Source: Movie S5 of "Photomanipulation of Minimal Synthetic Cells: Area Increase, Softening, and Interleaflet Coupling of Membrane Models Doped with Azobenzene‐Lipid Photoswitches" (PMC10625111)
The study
The authors make synthetic, cell-free membranes from the ordinary lipid POPC mixed with azo-PC, a lipid with an azobenzene group in one tail that switches from trans to cis under UV (365 nm) and back under blue light. They test how the switching affects membrane shape and material properties at different azo-PC fractions.

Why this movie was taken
It is one of a set comparing vesicles with different azo-PC fractions under the same treatment. It shows one giant unilamellar vesicle with 10 mol% azo-PC, initial radius about 25 µm, in phase contrast with no fluorescent dye. It was prepared in sucrose with a little salt and diluted in salt-free glucose; the sugar difference gives the outline its contrast. An AC field (5 kV/m, 1 MHz) is applied first, then UV is added with the field kept on. Labels at the top right mark when each is on. Single panel, 8 frames per second, printed clock 0 to 30 s. No scale bar in the frames shown.

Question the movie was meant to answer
Does the vesicle's outline change under the AC field and under added UV, and if so how and how fast?

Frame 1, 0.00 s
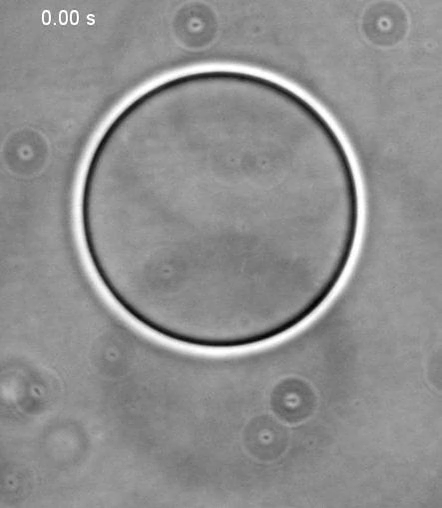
The system is a closed lipid bilayer with no proteins or cytoskeleton, so its shape depends only on membrane area, enclosed volume, tension and bending stiffness. Sugar trapped inside holds the volume nearly constant over seconds, because water cannot leave without concentrating it. The bilayer itself barely stretches, so the vesicle can depart from a sphere only if it has more area than its volume requires, some of it hidden in thermal undulations.

The AC field tests for that reserve. Salt makes the interior more conductive than the surroundings, so at 1 MHz the electrical stress should pull the vesicle into a prolate along the field, smoothing the undulations first. UV then tests the lipids: in other azo-PC membranes, the bent cis tail takes up more area than the straight trans tail and softens the bilayer. With one lipid in ten switchable, any added area should appear as extra elongation under the same field.

For now the vesicle is at rest, with no field or UV label showing. Its outline is essentially circular and smooth, with no visible undulations, buds or internal tubes, so it has little obvious spare area. One still frame cannot rule out small, fast fluctuations. The azo-PC is probably mostly trans.

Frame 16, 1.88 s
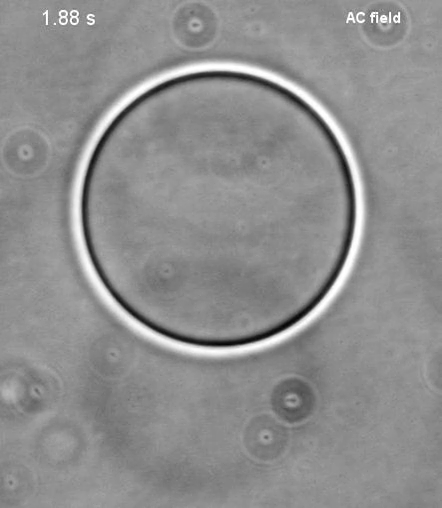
The vesicle stayed circular through the whole field-free period, with an aspect ratio of about 1.002 and no visible shape fluctuations, which strengthens the earlier guess that it has little obvious spare area. Undulations too small or too fast for this imaging could still store some. It moved only slightly, about 0.1 µm/s sideways.

The AC field label appears for the first time in this frame, and the membrane may just be starting to yield: it is about 0.3% longer along one axis than a moment earlier, an aspect ratio near 1.006, slightly above the field-free scatter. That so little has happened does not imply resistance. At 5 kV/m the electrical stress is only a few hundredths of a pascal, but the water it must move has a viscosity of about 1 mPa·s, so their ratio gives a response time of the order of 0.05 s. A stretch of a few per cent could therefore finish within a frame or two, and the field has probably been on for only part of one frame. No UV label is showing, so this is still the baseline before photoswitching.

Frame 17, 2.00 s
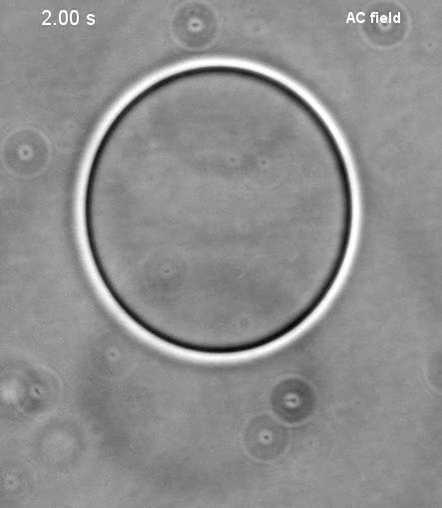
The vesicle is now yielding to the AC field. Within one frame interval it lengthened by about 4% along one axis and narrowed by about 3% across it, becoming a smooth ellipse with an aspect ratio near 1.08. That fits a prolate stretched along the field at nearly constant volume, with water flowing inside rather than across the membrane.

At constant volume, so small a stretch needs only about 0.1% more apparent area. The bilayer probably supplies it by flattening thermal undulations too fine to see, so the smooth circular outline did conceal a small usable reserve. Direct lipid stretching is unlikely to contribute much under so weak a stress.

The step came one frame after the field label first appeared, so the membrane responded about as fast as this frame rate can show, and there is no delay to explain by tension or drag. One step cannot show whether elongation has finished. UV is still off, so azo-PC switching is not the cause.

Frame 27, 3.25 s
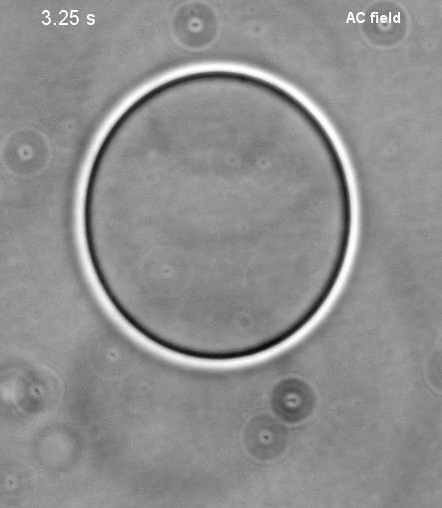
The membrane has now nearly reached balance with the AC field. The step seen by 2.00 s was most of the response: the vesicle then lengthened by only about 0.3% more and narrowed by about as much, mostly within half a second, and holds a smooth prolate with an aspect ratio near 1.08.

Such a fast rise to a near-plateau suggests that the easily released undulations have been pulled flat. Each further bit of hidden area then costs exponentially more tension, so the pull stalls at a small strain; a rough balance with the electrical stress gives a tension of about 10⁻⁶ to 10⁻⁵ N/m.

The whole vesicle also drifted by about 1 µm along its long axis. This motion began with the field: before it, the vesicle moved only slowly sideways, with no measurable motion along this axis. The drift is therefore probably driven by the field, through a field gradient or the fluid flow it sets up. UV is still off, so this shape is the mostly-trans reference.

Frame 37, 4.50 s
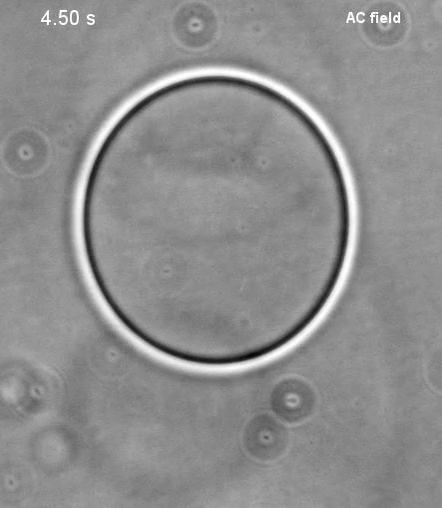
The vesicle did not visibly change shape: its length and width changed by only about 0.1%, and the aspect ratio remained about 1.08. This confirms that the membrane had essentially reached balance with the AC field by 3.25 s. Any creep is tiny, so no large slow reserve, such as folds or tubes being drawn into the surface, is feeding the outline, and there is no measurable volume loss freeing up area. The undulations that could easily be flattened at this stress have probably been used, and membrane tension now holds against the electrical pull.

The whole vesicle kept drifting about 0.8 µm along its long axis, with a sideways shift of about 0.2 µm, without deforming. The surrounding specks stayed fixed, but because they probably lie in the optics, they cannot by themselves separate fluid flow from stage movement. UV is still off, so this nearly steady prolate is a firm baseline: a large extra elongation after UV could not easily be put down to continuing field-driven creep.

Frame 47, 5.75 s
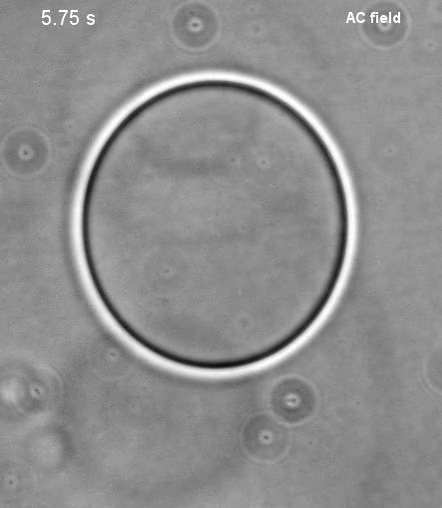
The vesicle is still held at its field-on balance, with no visible change in shape: length and width have changed by about 0.1% or less, and the aspect ratio is about 1.08 to 1.09. The near-plateau has now lasted more than 3.5 s, so a mostly-trans membrane under this stress releases very little further area on that timescale.

The bilayer also appears to remain an intact barrier. Its outline keeps strong contrast, arguing against substantial mixing of the inner sucrose and outer glucose. That is expected, since 5 kV/m could put at most about 0.2 V across this membrane, and less at 1 MHz, well below the roughly 1 V that porates other POPC-like bilayers.

The vesicle drifted a further 0.8 µm along its long axis and slightly sideways, without deforming. A defocused body nearby shifts sideways much faster, and was already doing so before the field came on, so a sideways flow that varies with depth is likely in addition to the field-linked drift. UV remains off.

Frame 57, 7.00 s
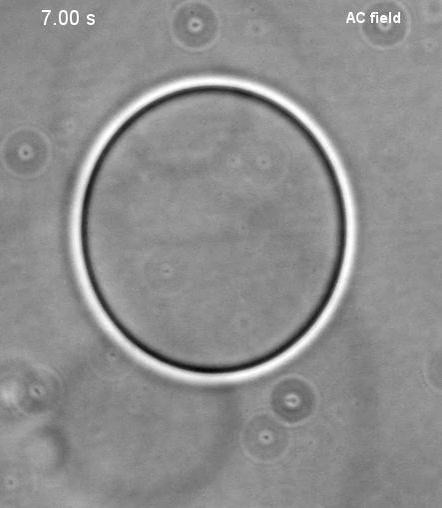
The vesicle remains at its field-on balance with no visible shape change: length and width match the earlier values to about 0.1%, and the aspect ratio stays between 1.08 and 1.09. The mostly-trans bilayer has now held this stress for about 5 s with almost no creep, so tension is still balancing the electrical pull. The outline stays smooth and well contrasted, with no bud, tube or sign of substantial sugar leakage.

The vesicle drifted about another 0.9 µm along its long axis, with a slight sideways shift, at roughly the earlier pace. A large, faint, out-of-focus body beside one pole, probably another vesicle at a different depth, moved sideways much faster and its edge became more distinct. These different speeds strengthen the case against stage movement alone. The sideways part fits a flow that varies with depth, while the drift along the axis, which started with the field, is probably field-driven. Because the drift does not measurably distort the membrane, it should not be mistaken for a response once UV, still off, begins.

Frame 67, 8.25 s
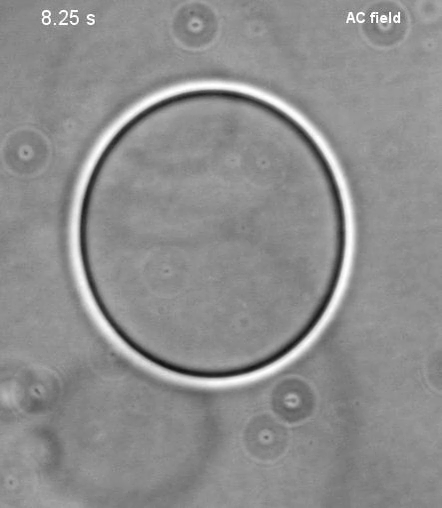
The vesicle did not visibly change shape: its length and width match the earlier values to about 0.1%, leaving the aspect ratio between 1.08 and 1.09 more than 6 s into the field. The mostly-trans bilayer's tension still balances the electrical pull. The sharp, well-contrasted outline gives no sign that the membrane is losing its sugar gradient or drawing on much further area.

The vesicle drifted another 0.8 µm or so along its long axis and about 0.2 µm sideways. The edge of the defocused body beside one pole moved about 3 µm sideways, but its blurred outline is also shrinking and sharpening as the body nears focus, so the body itself moved less, roughly 2 µm. That is still about ten times the vesicle's own sideways shift, which is hard to explain by stage movement alone and fits a flow that varies with depth. The vesicle's pole shows no flattening or tugging as the body slides past, so the two are probably at different depths and not touching. UV is still off.

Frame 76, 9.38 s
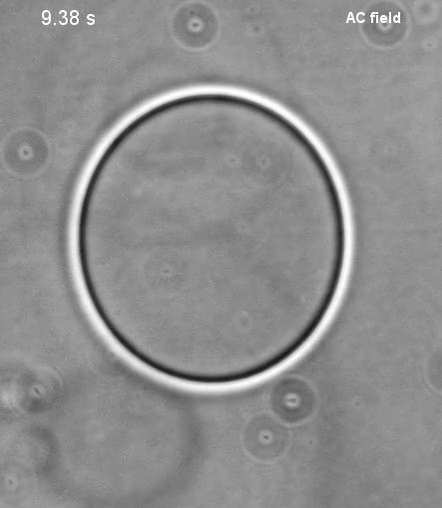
The vesicle did not visibly change shape. Its length and width match the earlier values to about 0.1%, and its aspect ratio is still between 1.08 and 1.09 more than 7 s after the AC field came on. Membrane tension in the mostly-trans bilayer therefore still balances the electrical pull, with no sign of substantial slow area release or volume loss. The outline remains smooth and strongly contrasted, with no bud, tube or substantial loss of the sugar gradient.

The vesicle drifted about another 0.9 µm along its long axis and 0.2 µm sideways. The defocused body beside one pole moved about 2 µm, mainly sideways, while its blurred outline kept shrinking, which means it is also approaching the plane of focus. Its depth is therefore still changing, as for a sucrose-filled vesicle that is settling, though the direction cannot be read here. The pole kept its curvature as the body passed, which supports the view that the two are not mechanically coupled. UV is still off, so the movie has not yet tested azo-PC switching.

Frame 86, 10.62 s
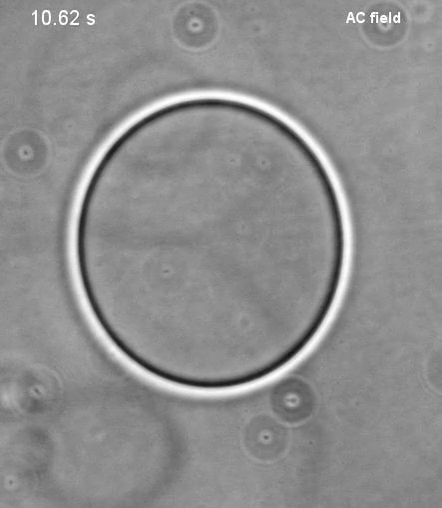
The vesicle did not visibly change shape: its length and width match the earlier values to within 0.1%, and the aspect ratio stays between 1.08 and 1.09 more than 8.5 s into the field. Tension in the mostly-trans bilayer still balances the electrical pull, and the smooth, well-contrasted outline shows no bud, tube or substantial loss of the sugar gradient.

The vesicle drifted about another 0.9 µm along its long axis and 0.2 µm sideways, while the defocused body beside one pole moved about 2 µm, mainly sideways, still shrinking toward focus. As the vesicle's rim reached the edge of a stationary speck's halo, neither the speck moved nor the membrane dented, which supports the view that the specks lie in the optics and do not obstruct the vesicle. With UV still off, this adds only to the pre-switching reference and says nothing yet about azo-PC.

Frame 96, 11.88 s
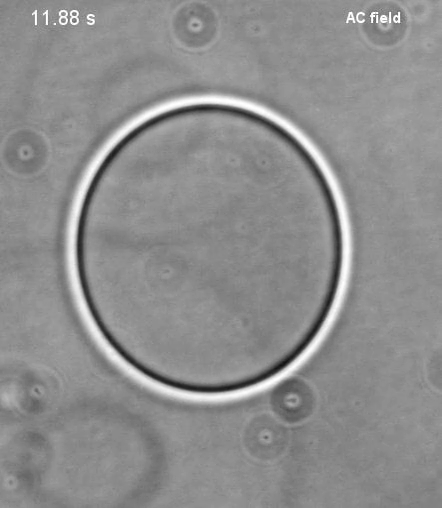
The vesicle did not visibly change shape: its length and width match the earlier values within measurement error, leaving the aspect ratio between 1.08 and 1.09 almost 10 s after the AC field came on. The mostly-trans bilayer behaves as a membrane of nearly fixed usable area around a fixed volume, with tension still balancing the steady electrical stress. Its outline remains smooth and well contrasted, with no bud, tube or sign of substantial sugar leakage.

The vesicle drifted about another 0.9 µm along its long axis and only slightly sideways, at its earlier pace. The defocused body beside one pole moved about 2 µm, mainly sideways, and its edge is now farther from the vesicle's rim. The membrane nearby kept its curvature as the body moved away, again giving no sign that the two were attached. UV is still off, so azo-PC switching remains untested.

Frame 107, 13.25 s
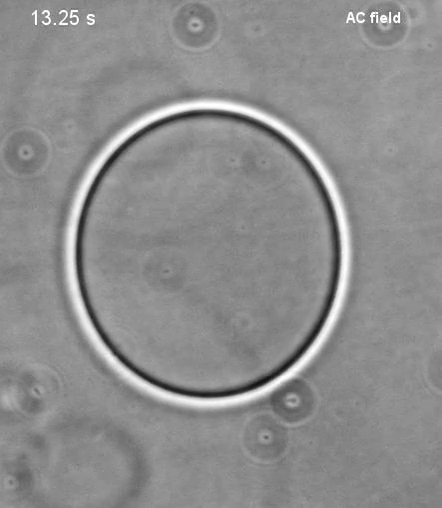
The vesicle did not visibly change shape, and it ends the field-only period at an aspect ratio of about 1.08 to 1.09. Over the 10 s since 3.25 s it has crept only from about 1.083 to 1.087, a lengthening of about 0.2%. That needs only about 0.01% more area, so the mostly-trans bilayer's tension still balances the electrical pull. In other POPC vesicles a field can slowly draw out small hidden structures such as tubes (PMC9221121), which could account for so slight a creep. The smooth, well-contrasted outline shows no bud, tube or substantial loss of the sugar gradient.

The vesicle drifted about another 1 µm along its long axis and about 0.2 µm sideways, again without deforming. The defocused body beside one pole moved about 2 µm, mainly sideways, and fainter out-of-focus outlines beyond the opposite pole shift the same way. Several objects at other depths therefore move together sideways, which favours a shared flow there over motion peculiar to one neighbour. UV is still off, so azo-PC switching remains untested.

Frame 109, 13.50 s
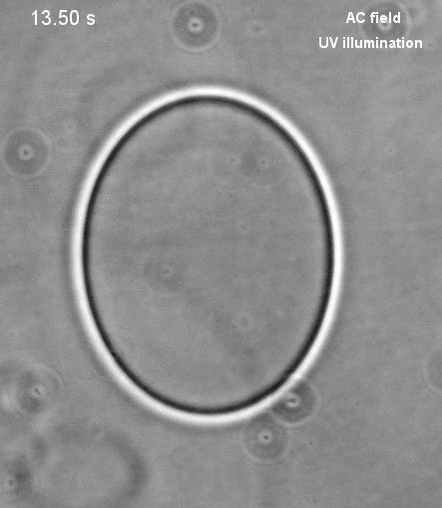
UV has now broken the balance between tension and the AC field: with the field unchanged, the vesicle quickly stretches further into a smooth prolate. It lengthened by about 3% by 13.38 s, when the UV label appeared, and about 11% by 13.50 s, while narrowing about 5%. Its aspect ratio rose from 1.08 to about 1.14, then 1.26–1.27. Both poles advanced as both flanks drew in, keeping the estimated volume nearly constant, so water loss is not the source of slack.

This shape needs roughly 0.9% more apparent area than the field alone released. Azo-PC switching to its bulkier cis form probably expanded the bilayer and lowered tension; softening could also help. After more than 11 s without creep, delayed field response is unlikely, and UV heating would have to reach perhaps a few degrees almost instantly. The larger second step shows elongation still under way, so its rate may partly reflect viscous drag rather than switching alone.

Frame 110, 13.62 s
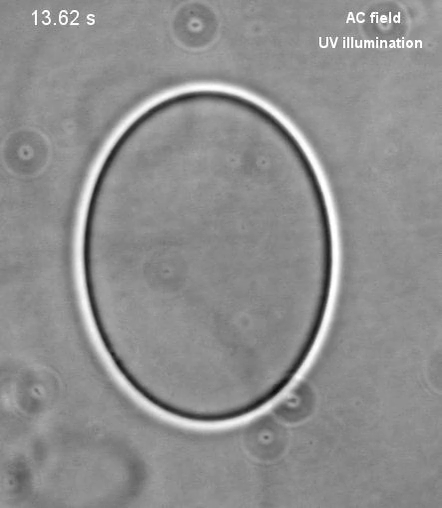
The vesicle is still elongating under the unchanged field, but the rapid phase is already slowing. It lengthened by about another 3% and narrowed by about 1.5%, against roughly 8% in the previous step, taking the aspect ratio from about 1.26 to 1.32. Both poles advanced and both flanks drew in, and the estimated volume is unchanged within error, so the extra length again comes from membrane area, not water loss.

The total apparent area gained since UV began is now about 1.2–1.3%, roughly 0.4% of it in this interval. Because bulkier cis tails should enlarge a bilayer with one switchable lipid in ten by a few percent at most, switching alone could plausibly supply this. The slowdown probably means that the trans pool is running down, that tension is rebuilding as the slack is used, or both; one smaller step cannot separate them. The smooth outline, without visible fluctuations or buds, suggests the field is pulling out new area as it appears.

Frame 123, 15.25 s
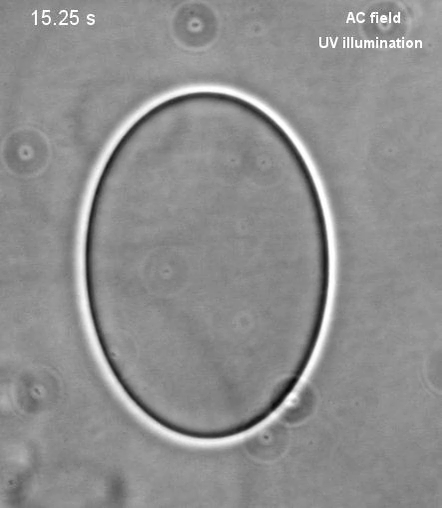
The vesicle has completed most of its UV response and settled into a new balance with the unchanged AC field. It lengthened by about another 5% and narrowed by about 2%, raising the aspect ratio from about 1.33 to 1.42. Most of this came in the first half second, with the remaining distance shrinking by roughly 40% in each frame, a time constant near 0.25 s; after about 14.5 s its length held almost steady, while both poles shifted together as the vesicle drifted. The full deformation therefore took roughly 1 s from the UV label.

The estimated volume is unchanged within the 1–2% uncertainty of locating the edge, so the membrane has exposed about 2% more apparent area than before UV. Azo-PC has probably neared its photostationary mix, where cis formation balances the return to trans, while tension limits how much area the field can draw out. The shape alone cannot separate molecular expansion from flattening of undulations in a softer bilayer. The strong contrast and smooth outline give no sign of substantial leakage, budding or tubes.

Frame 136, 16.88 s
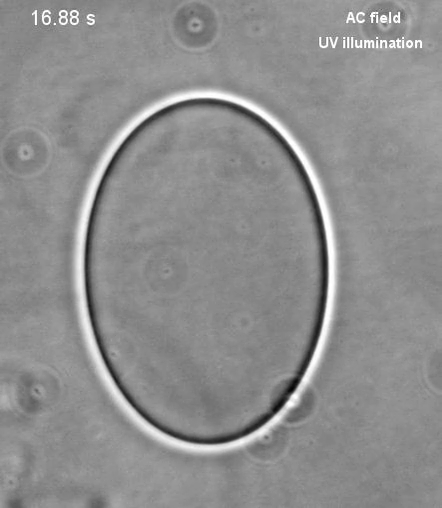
The vesicle did not visibly change shape. Its length and width match those at 15.25 s within measurement error, so the UV response has now held at an aspect ratio of about 1.42 for more than 2 s. With the field fixed, any substantial further lipid expansion should stretch the vesicle more, so this plateau strengthens the idea that the azo-PC is near its photostationary cis–trans mix. It does not show that every azo-PC molecule is cis.

A gradual UV side effect, such as progressive warming or lipid oxidation that enlarges the bilayer, also looks unlikely on this timescale. The smooth, strongly contrasted outline shows no bud, tube or substantial sugar leakage, so the bilayer apparently carries its extra area while remaining a good barrier.

Both poles shifted by about 1 µm in the same direction along the long axis, at the earlier pace, so this is continuing drift rather than deformation.

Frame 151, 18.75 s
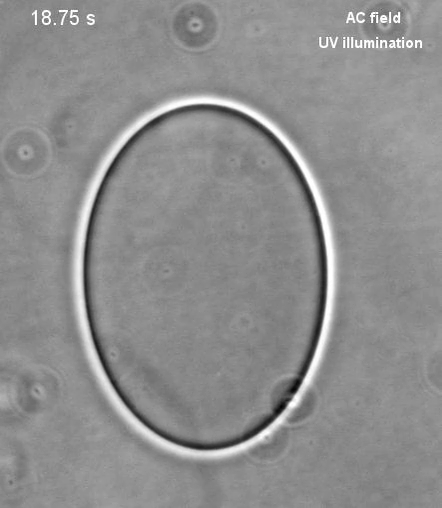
The vesicle did not visibly change shape. Its length and width match those at 16.88 s within measurement error, so the prolate has now held an aspect ratio of about 1.42 for more than 4 s after its length levelled off. This extends the evidence that tension balances the field and that the azo-PC is near its photostationary mix, in which individual lipids probably keep switching both ways while the average area stays constant.

The outline also remains smooth, without buds or tubes. If UV had enlarged one leaflet much more than the other, the bilayer would tend to curve locally, so this fits azo-PC switching similarly in both leaflets. It is weak evidence, however, because field-driven tension would also suppress such curvature. The strong contrast still argues against substantial sugar leakage.

Both poles shifted together by about 1 µm along the long axis, with a slight sideways shift of the whole vesicle, which is continuing drift.

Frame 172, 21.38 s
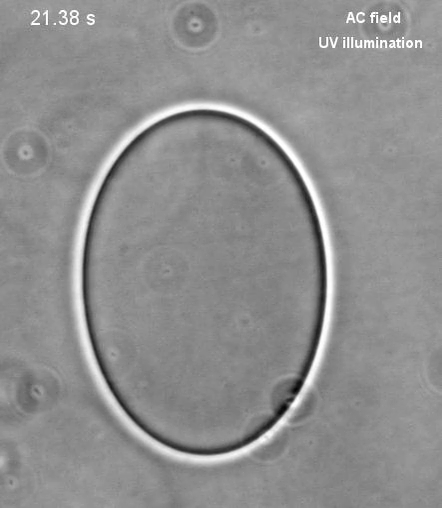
The vesicle did not visibly change shape, and its aspect ratio has stayed close to 1.42 for almost 7 s since elongation stopped. Close measurement shows only a very slight relaxation since 15.25 s: about 0.2% shorter and 0.3% wider, an aspect ratio falling by about 0.01. The UV-exposed bilayer therefore creeps no further and gives back almost none of its extension, so its tension still balances the AC field at the enlarged area.

That near-steadiness needs an almost constant average cis fraction. Other cis azobenzene lipids in POPC vesicles showed no significant return to trans in the dark (PMC9221121), so the balance is probably set by UV driving isomerization both ways, perhaps with a small push toward trans from any blue in the imaging light. Because UV and field have both stayed on, the plateau shows stability but does not test whether the area gain is reversible.

The outline remains smooth and strongly contrasted, giving no sign of budding or substantial sugar leakage. Both poles moved about 1 µm the same way along the long axis, about a third slower than in the previous interval, which is drift rather than deformation.

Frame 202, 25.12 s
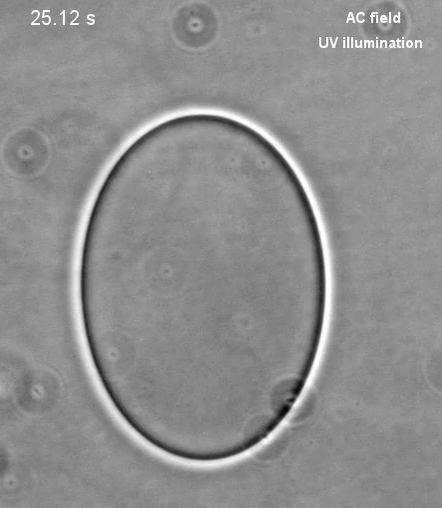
The vesicle did not visibly change shape, and its aspect ratio is about 1.41 to 1.42 after more than 10 s on the UV plateau. The slight relaxation has nearly stopped, totalling only about 0.3% of the length. The plateaus before and after UV are about equally long and both nearly flat beside the step between them, which ties that step to the UV exposure rather than to slow creep.

The shape is also a sensitive check on volume. If usable area were fixed, a net volume gain of just 1% would use up about a third of the excess area and round the vesicle to an aspect ratio near 1.33. Even if all the small relaxation came from swelling, it would amount to only about 0.1%, so the bilayer with cis azo-PC remains a good barrier. A small shift in the isomer balance or in the field could equally explain it.

Both poles moved about 0.9 µm the same way, at roughly two-thirds of the previous pace. As drift slowed without any substantial recoil, flow is unlikely to be holding the elongation.

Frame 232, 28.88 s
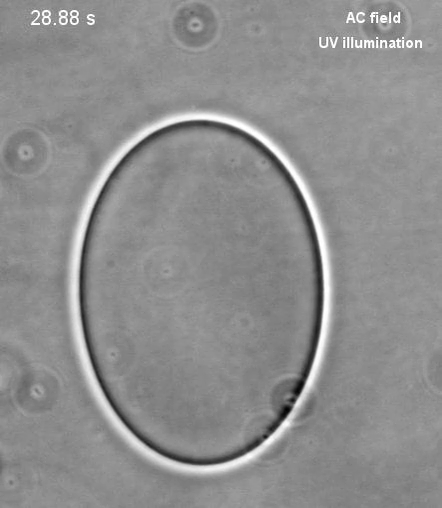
The vesicle did not visibly change shape. Its length and width match those at 25.12 s within measurement error, so the aspect ratio has held at about 1.41 to 1.42 for about 14 s, longer than the field-only plateau. The UV-exposed bilayer still balances the electrical pull, so both its average cis fraction and its enclosed volume are probably steady. The smooth outline still shows no bud, tube or substantial sugar leakage. Both poles moved about 0.9 µm the same way, with a slight sideways shift, which is drift.

The membrane's response therefore came in two quick steps: the field drew out about 0.1% of hidden area, then UV made roughly 2% more available within about 1 s. Azo-PC expansion, probably aided by softening, is the best explanation. The study's companion movie of a POPC vesicle without azo-PC supports it: under the same field and UV that vesicle makes no such step, its aspect ratio staying between about 1.04 and 1.05. Direct heating or field creep under UV is therefore unlikely to be the cause. Reversibility, and whether UV alone would change the shape, remain untested in this vesicle.

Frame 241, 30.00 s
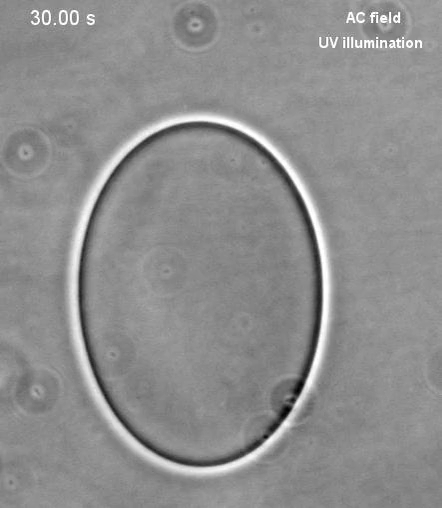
The vesicle did not visibly change shape: its length and width match those at 28.88 s within measurement error, so the movie ends with field and UV still on and the aspect ratio at about 1.41 to 1.42. The bilayer's tension still balances the electrical pull, and its smooth, strongly contrasted outline shows no late bud, tube or substantial sugar leakage. Both poles moved about 0.3 µm the same way, with a slight sideways shift, continuing the recent slow drift.

This end state measures the area made available at one electrical stress, not necessarily all the area UV created. Some could remain in undulations too fine to see, which a stronger field might pull out. If azo-PC expansion is the cause, vesicles with more azo-PC should gain more area. The companion 50 mol% vesicle fits this: under the same field and UV its membrane first ripples and buds, then stretches into a much longer prolate. Each vesicle starts with its own reserve of area, so single examples cannot give a dose response.

